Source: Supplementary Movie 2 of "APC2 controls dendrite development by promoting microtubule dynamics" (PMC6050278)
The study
The authors examine APC2, a brain-specific relative of the tumour suppressor APC, in cultured rat hippocampal neurons, and use cell lines to test how parts of its C-terminus interact with the cytoskeleton.

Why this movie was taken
It is an inducible heterodimerization assay in live Cos7 cells. FKBP-eGFP-CAAX is anchored to the membrane; the APC2 pieces carry FRB and RFP. Rapalog links FKBP to FRB. Rows, one cell each: top, the whole C-terminus (APC2-C); middle, fragment C1; bottom, fragment C2. Columns: left, the RFP-tagged APC2 piece in a heat colour scale (dark red low, yellow-white high); middle, FKBP-eGFP-CAAX, mostly green (brightest areas white); right, merge. Microtubules are not labelled separately. Live spinning-disk imaging, one frame every 30 s for 40 min after rapalog addition; printed clock 00:00 to 40:00 (min:s). A scale bar is drawn, but its length is not stated for the movie.

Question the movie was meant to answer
After rapalog addition, does the distribution of each APC2 piece and of the membrane-anchored protein change, and does this differ between the three pieces?

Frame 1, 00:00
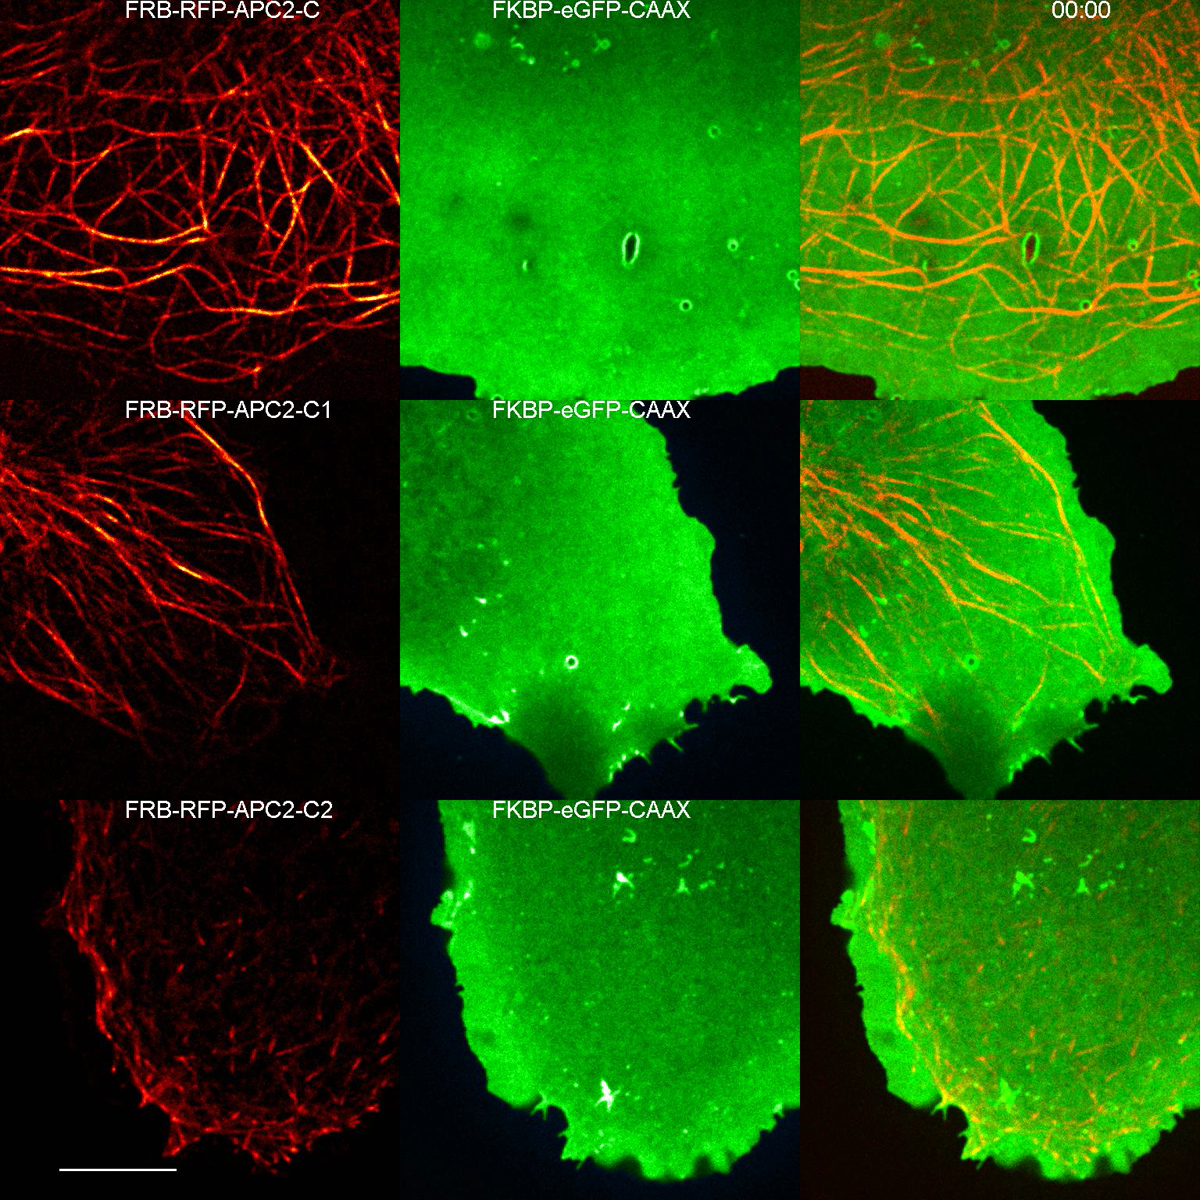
Each Cos7 cell holds two protein partners that barely interact until rapalog joins them. FKBP-eGFP-CAAX carries a lipid-modified tail that inserts into the plasma membrane, where it can diffuse laterally. The FRB-tagged APC2 pieces sit in the cytoplasm and bind whatever their own sequences recognise, most likely microtubules, as the C-terminus of the relative APC does [PMC4895226]. Once rapalog bridges FKBP to FRB, the two affinities compete. The membrane could strip APC2 from its filaments, or filament-bound APC2 could gather the anchor into lines beneath the cortex. If both grips hold, the microtubules themselves should be drawn against the membrane, and the anchor would then trace them.

At time zero the partners still look independent. APC2-C decorates long, curved, crossing filaments, some bright enough to suggest bundles, and C1 lines filaments fanning out toward the cell edge; both patterns fit binding along the microtubule lattice, though microtubules are not labelled separately. C2 instead marks short dashes scattered through the cell and crowded near its margin. That resembles growing microtubule tips, probably through EB proteins, but a single frame cannot show whether the dashes move.

The CAAX anchor spreads almost evenly over all three cells, with extra signal on ring-shaped vesicles, probably endocytic, on small edge protrusions and, in the C2 cell, on compact bright patches that have no matching C2. It shows no filament pattern, so coupling has not yet visibly reorganised it.

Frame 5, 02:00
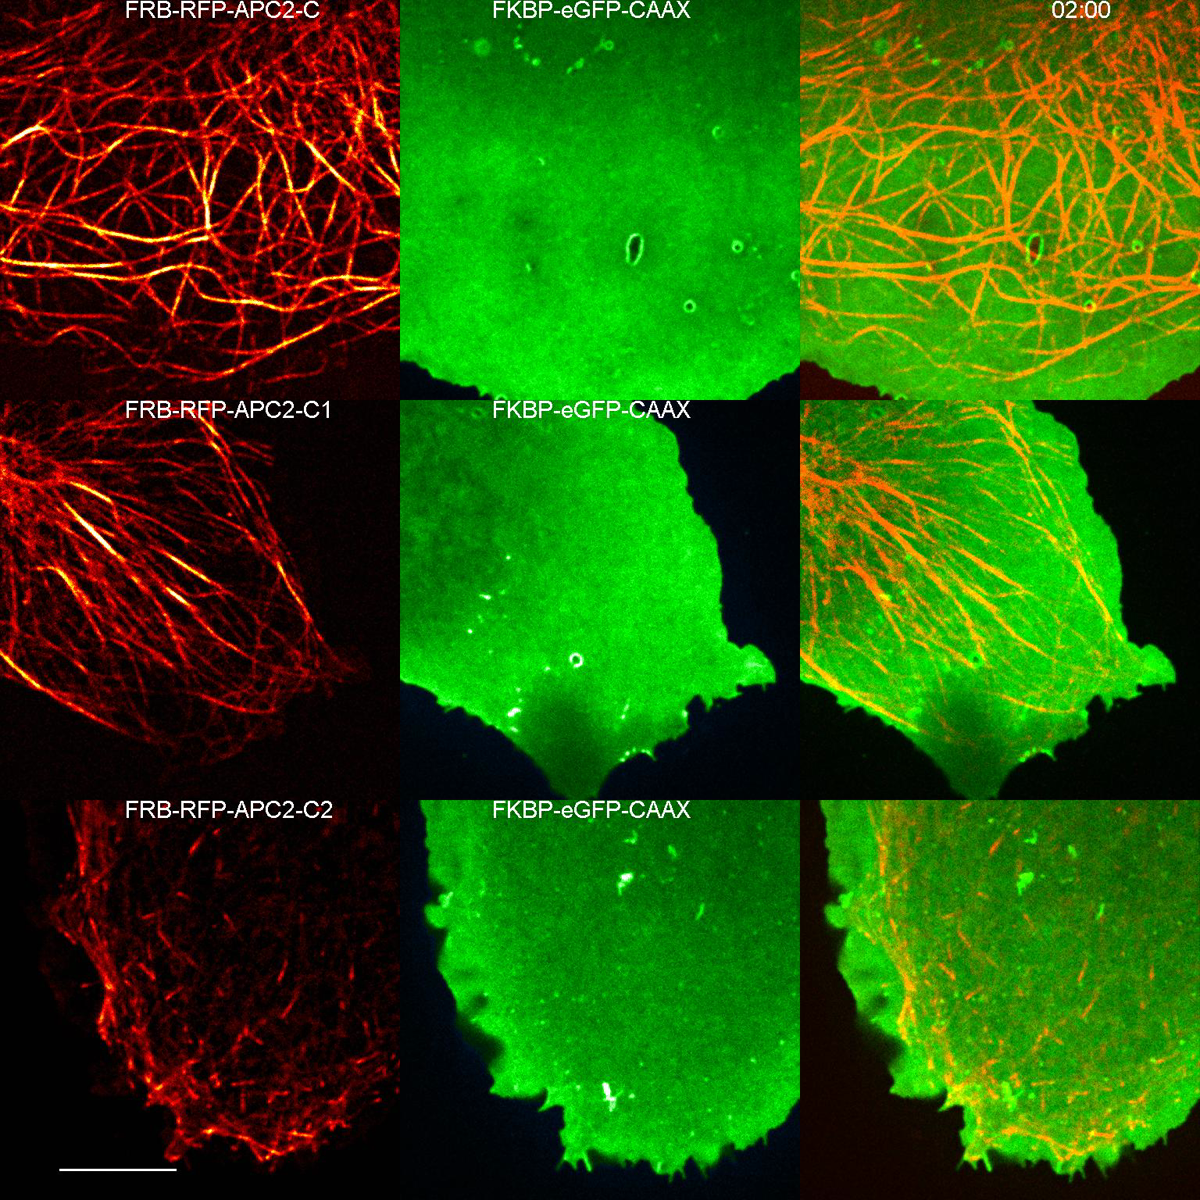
All three APC2 pieces brighten during these two minutes, by roughly half, while the membrane anchor keeps its level and stays evenly spread. APC2-C and C1 strengthen along stretches already bright at time zero, C1 now also shows fine filaments reaching the cell's lower corner, and C2 gains more and brighter dashes. About a third of extra signal appears within the first 30 s in every cell. Rapalog may already be drawing APC2, with its microtubules, toward the membrane being imaged; but so abrupt a rise shared by all three cells could equally come from focus or from the RFP itself. No piece has left its filaments for the membrane, and CAAX shows no lines, so any coupled anchor is probably too small a share of the pool to be seen.

The filaments bend and shift but keep their overall layout. C2's interior dashes, by contrast, appear in new places in each frame, supporting dynamic microtubule tips. Growing ends would typically travel several micrometres in 30 s, so individual dashes cannot be followed. C2 remains crowded behind the margin, where the lamella pushes outward and ruffles, as motile Cos7 cells commonly do.

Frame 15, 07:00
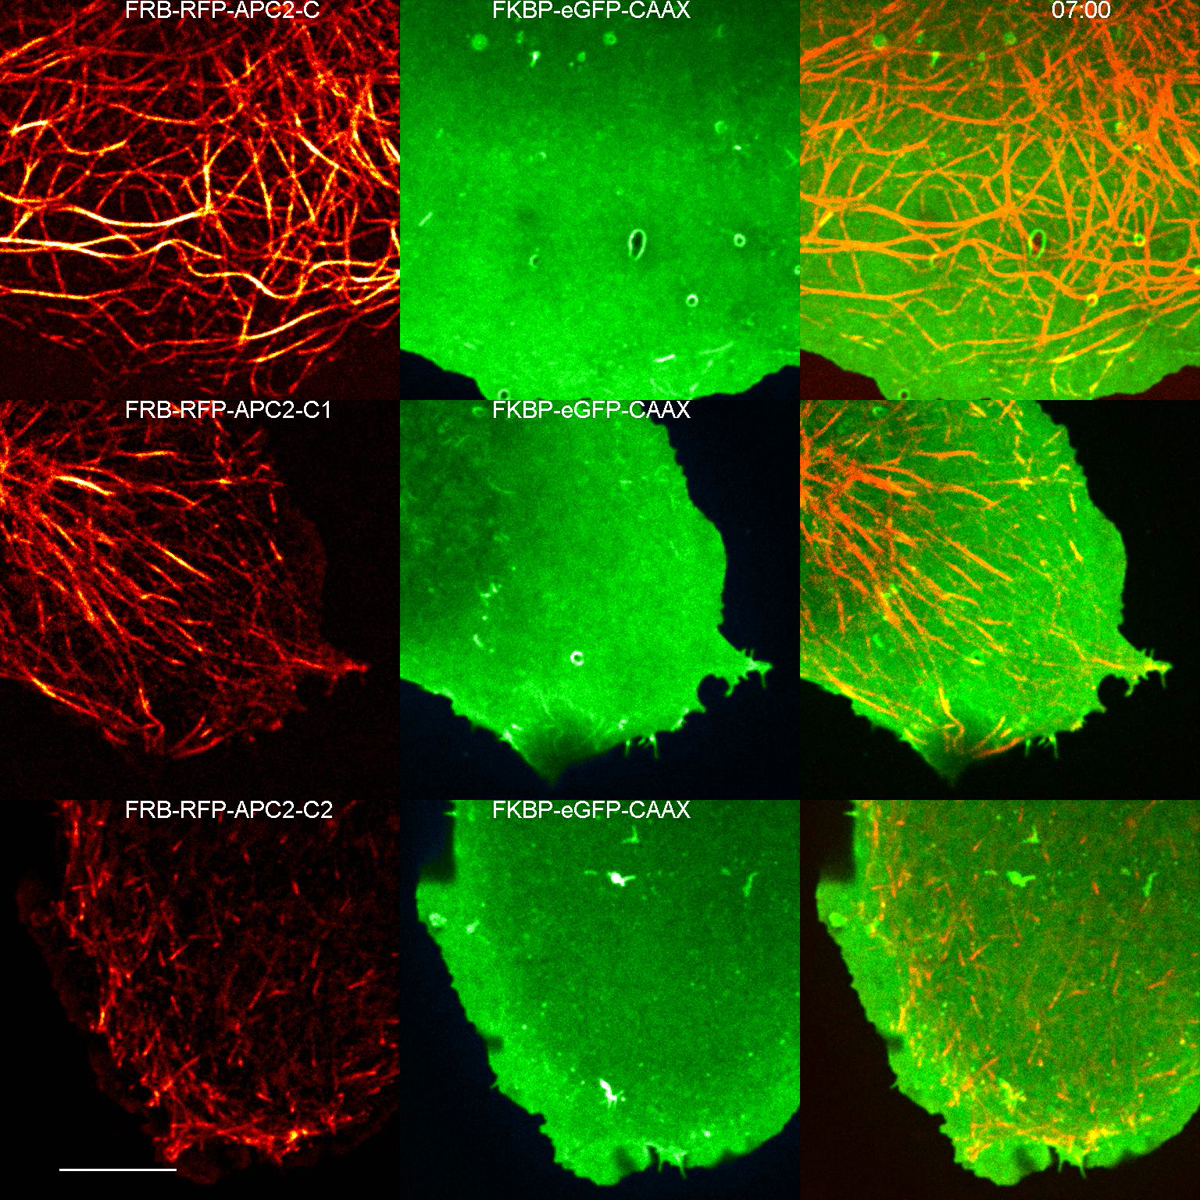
Rapalog coupling now becomes visible: the membrane anchor begins to gather along short stretches of APC2-bearing filament. In the APC2-C cell CAAX acquires small lines from about 3:30, clearest near the lower margin, where they coincide with APC2-C filaments; fainter ones appear in the C1 cell. Filament-bound APC2 is probably trapping diffusing FKBP-CAAX where filaments lie close to the membrane, and many linked molecules would hold each contact and draw the neighbouring stretch of filament in. Most anchor remains evenly spread.

C1 also responds in the other direction. A dim film of C1, with a weaker one of C2, fills the lamella, suggesting that the membrane recruits some of each. Meanwhile C1's long filaments parallel to the side edge give way, between about 5:00 and 7:00, to short peripheral segments. These may be surviving membrane contacts, but without a tubulin label, C1 redistribution cannot be separated from microtubule breakage or shrinkage. APC2-C keeps its long filaments, some now wavier.

C2 still marks short, changing dashes. They show no distinct CAAX lines, yet the anchor is already about 5% brighter on them than beside them, similar to the average on C1 filaments, so weak capture is probably starting there too.

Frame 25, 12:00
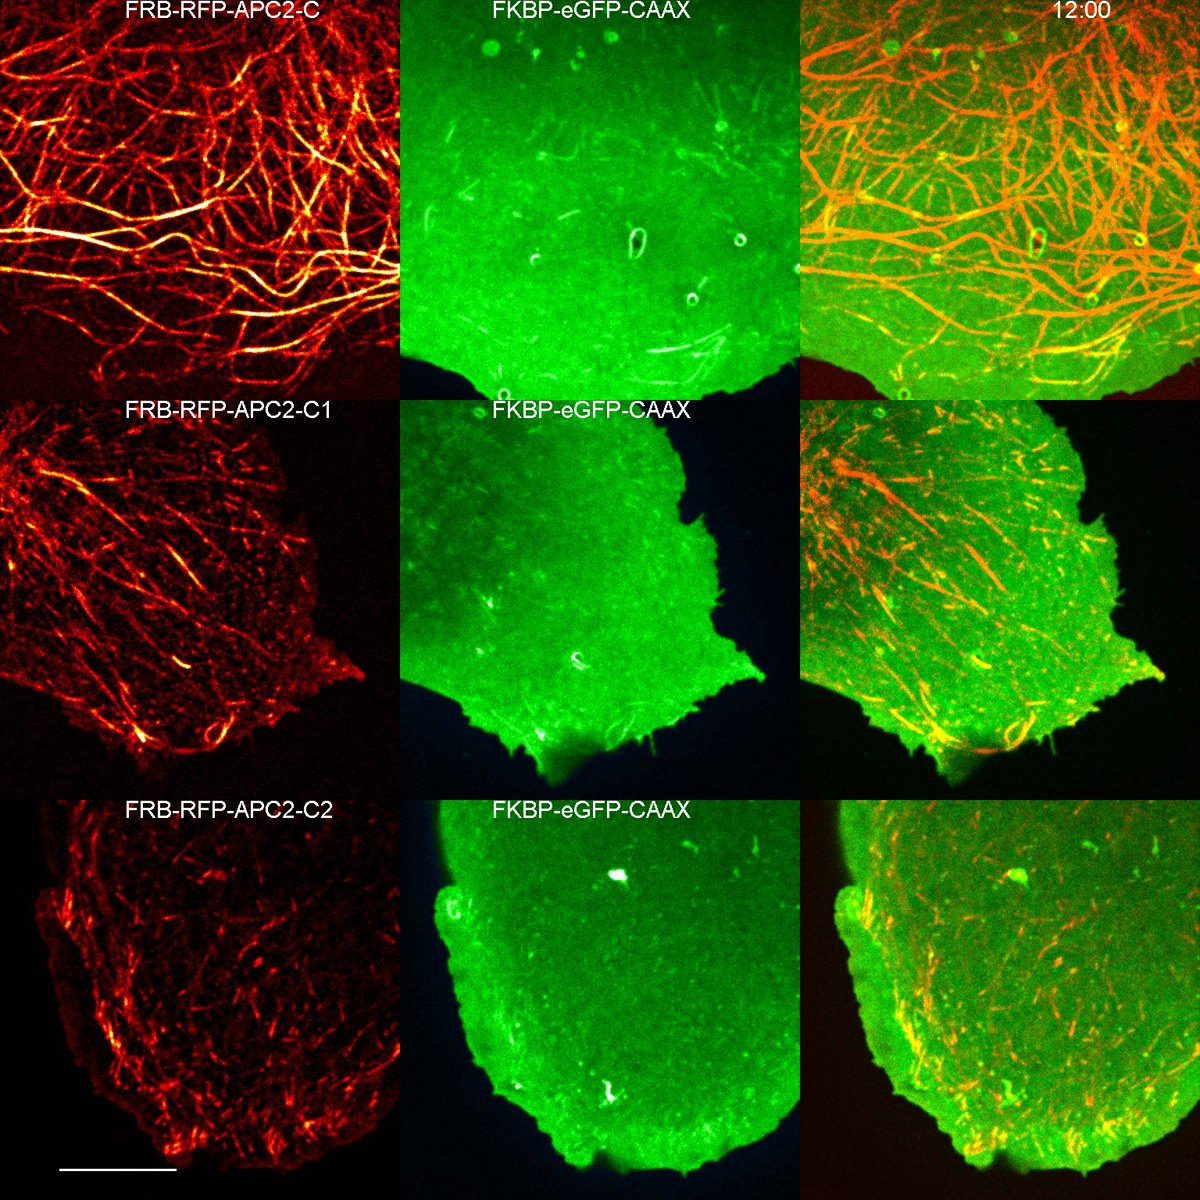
The APC2-C filaments now capture membrane anchor more effectively. CAAX lines near the lower margin have lengthened into several aligned strands, and new ones appear well inside the cell, each lying along part of an APC2-C filament. Because the filaments stay long and continuous, APC2-C is not being stripped off them: it probably holds many binding sites per filament, so coupled anchors accumulate wherever filaments touch the membrane.

C1 loosens its filament pattern further. Its long filaments become sparser, while short segments, puncta and a dim lamellar film increase, consistent with weaker lattice binding that lets membrane-coupled C1 come off. Microtubule loss could still contribute. Some C1 stays filament-bound: near the lower margin one filament has curled into a loop, faintly matched by CAAX, perhaps bent by membrane-linked forces.

C2 remains in changing dashes concentrated behind the margin, with a film in the lamella that has strengthened. CAAX now forms faint streaks and specks on these dashes, about 10% above the membrane beside them and no weaker than on C1 filaments, so C2 also captures the anchor, even while most of its dashes still move between frames. This cell's left edge has drawn in and smoothed slightly, within ordinary lamellar behaviour.

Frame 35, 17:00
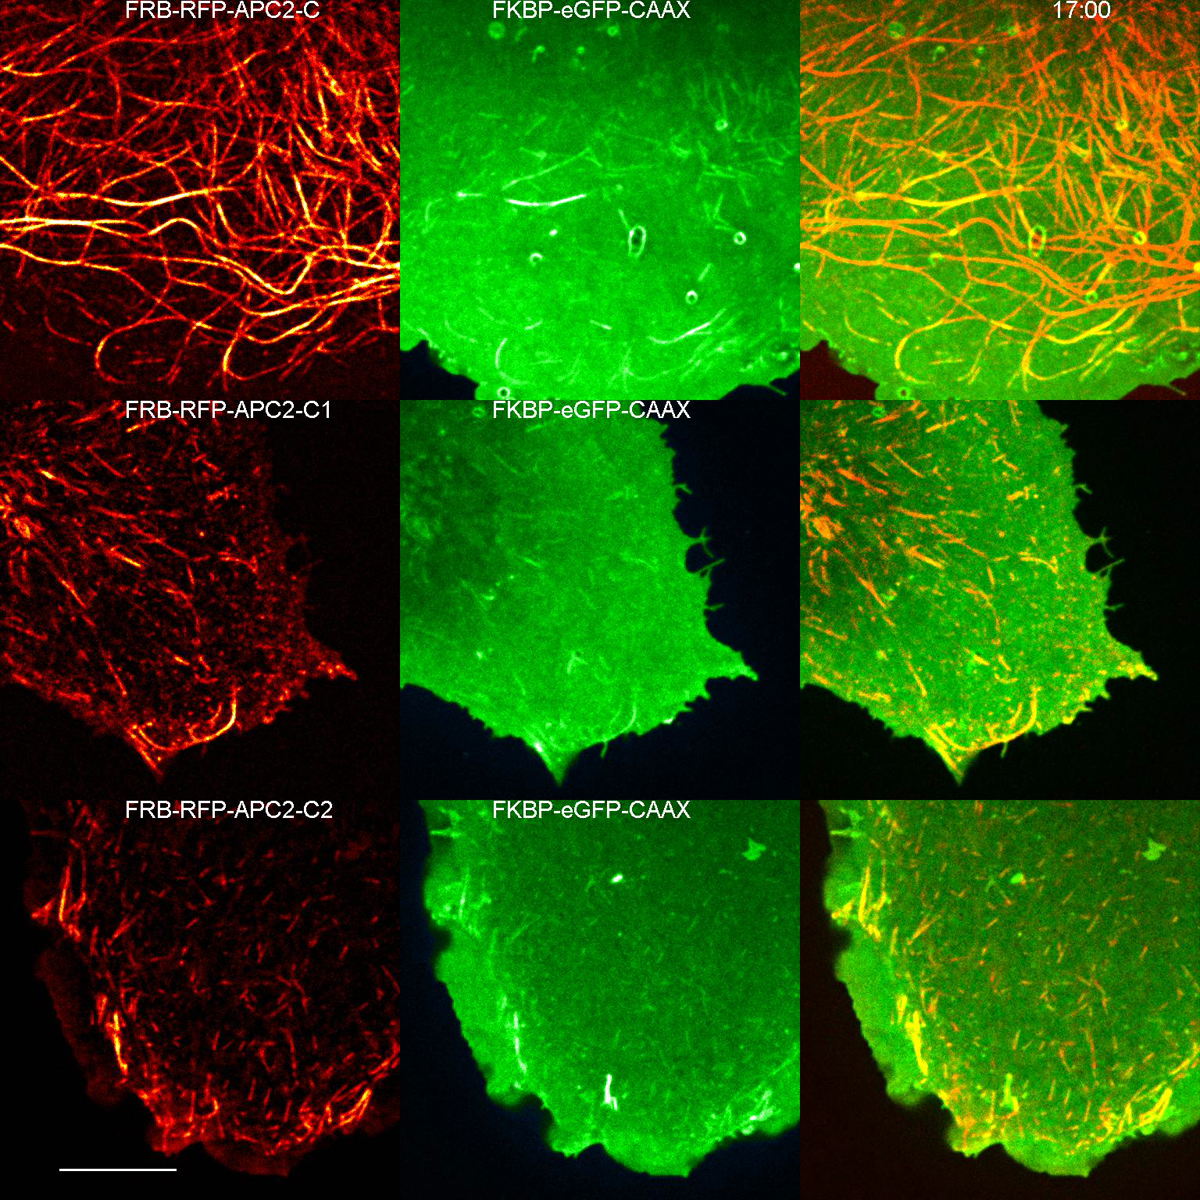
Membrane contacts now spread along filaments like a zip. In the APC2-C cell, two short CAAX segments on one thick interior bundle, present by about 13:00, extend toward each other and join into a single long line by 17:00. This progressive spread suggests that each contact brings the next stretch of microtubule close enough to be tethered. Near the margin, APC2-C filaments curl into hooks, one matched by CAAX, perhaps bent by growth or motor forces while held at the membrane.

C2's capture strengthens as well. CAAX lines behind the lamella become distinct from about 14:30 and coincide with C2 streaks, which have thickened and lengthened along the left margin; finer matching dashes appear at the lower right and across the interior. Some C2 dashes now keep their place from one frame to the next. Membrane-coupled C2 may be holding microtubule ends, or spreading back along the lattice where they crowd near the cortex. Ruffling could brighten CAAX locally, but would not by itself explain the matching lines.

C1 filaments fragment further into short segments and puncta, now about their most numerous. The former loop has opened into an arc along the lower edge, matched by CAAX, so some C1 remains filament-bound. This cell's side margin draws back, leaving thin retraction fibres.

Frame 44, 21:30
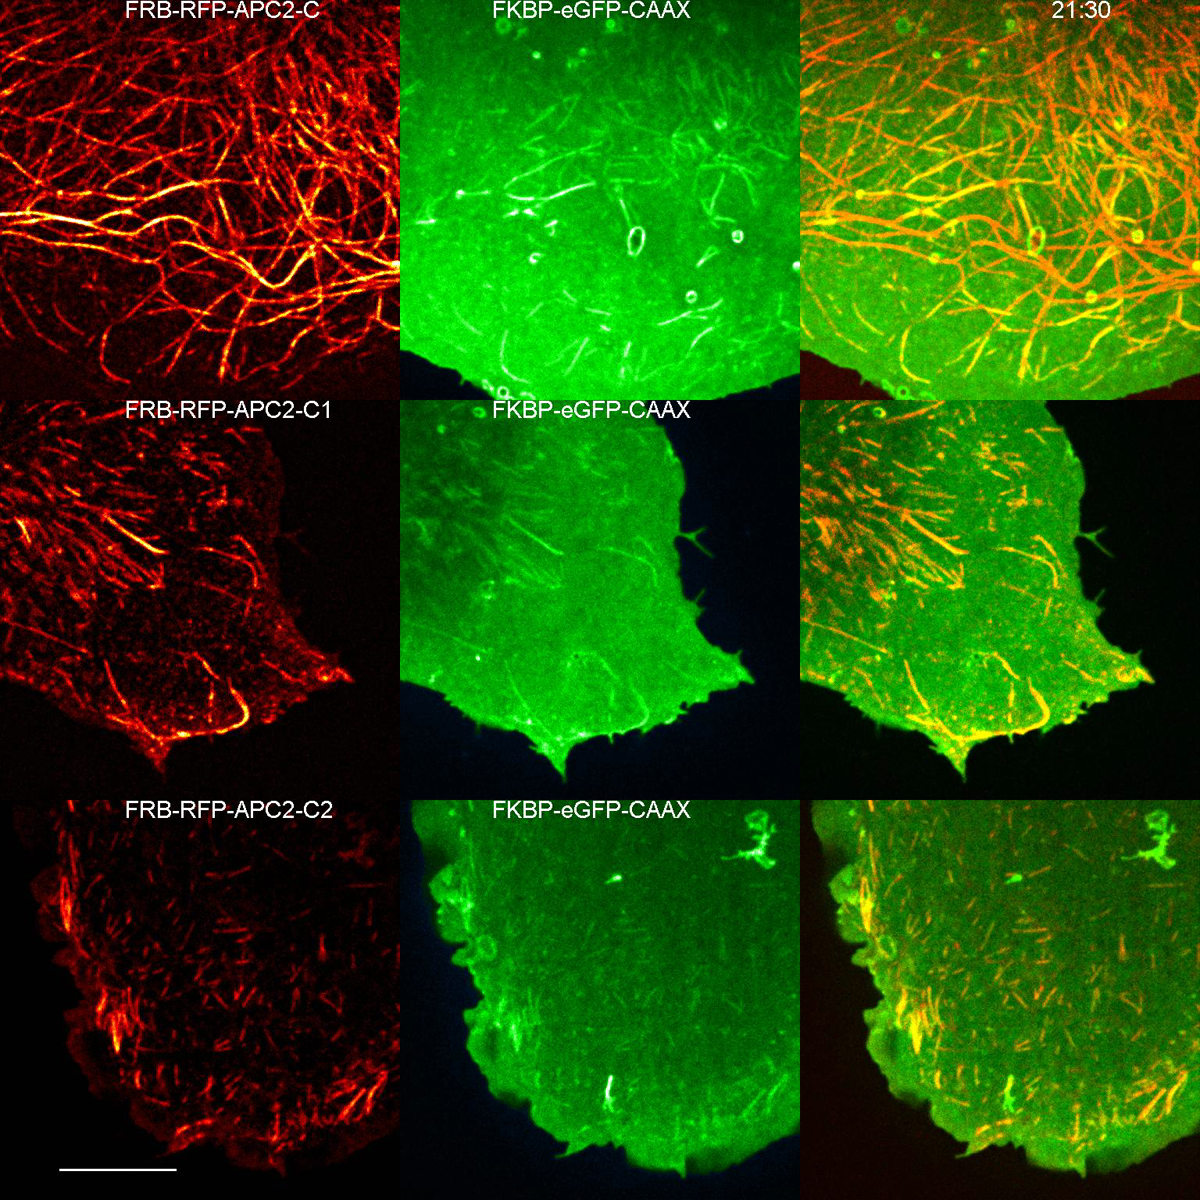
Membrane capture now spreads through the cell interior. In the APC2-C cell, CAAX lines multiply into a partial network that matches filaments well behind the margin. The filaments stay long, so APC2-C holds lattice and membrane together rather than leaving one for the other.

C1 changes course: longer filaments reappear in the fan and near the lower margin, many matched by CAAX lines, while puncta thin out between them. The fragmented phase was therefore not a one-way shift of C1 to the membrane. Microtubules may have regrown, or C1 may have rebound them, with coupled anchor now following; a small focus shift could contribute.

C2 dashes begin to settle. Early on they nearly all changed place within 30 s; now around half of the interior dash signal stays put between frames, and the matching CAAX dashes inside the cell become clearer. Growing ends may be slowed or held once enough membrane-coupled C2 gathers on them, though C2 shifting from ends to a static lattice would look similar. The left lamella draws back and ruffles, and the strong CAAX line there wavers beside finer strands. A bright CAAX rod near the lower margin lacks comparable C2 and was present at time zero, so it is not captured anchor and is probably a membrane fold or invagination. Another CAAX-rich patch, deeper in the cell, enlarges and branches with only faint C2, probably membrane remodelling.

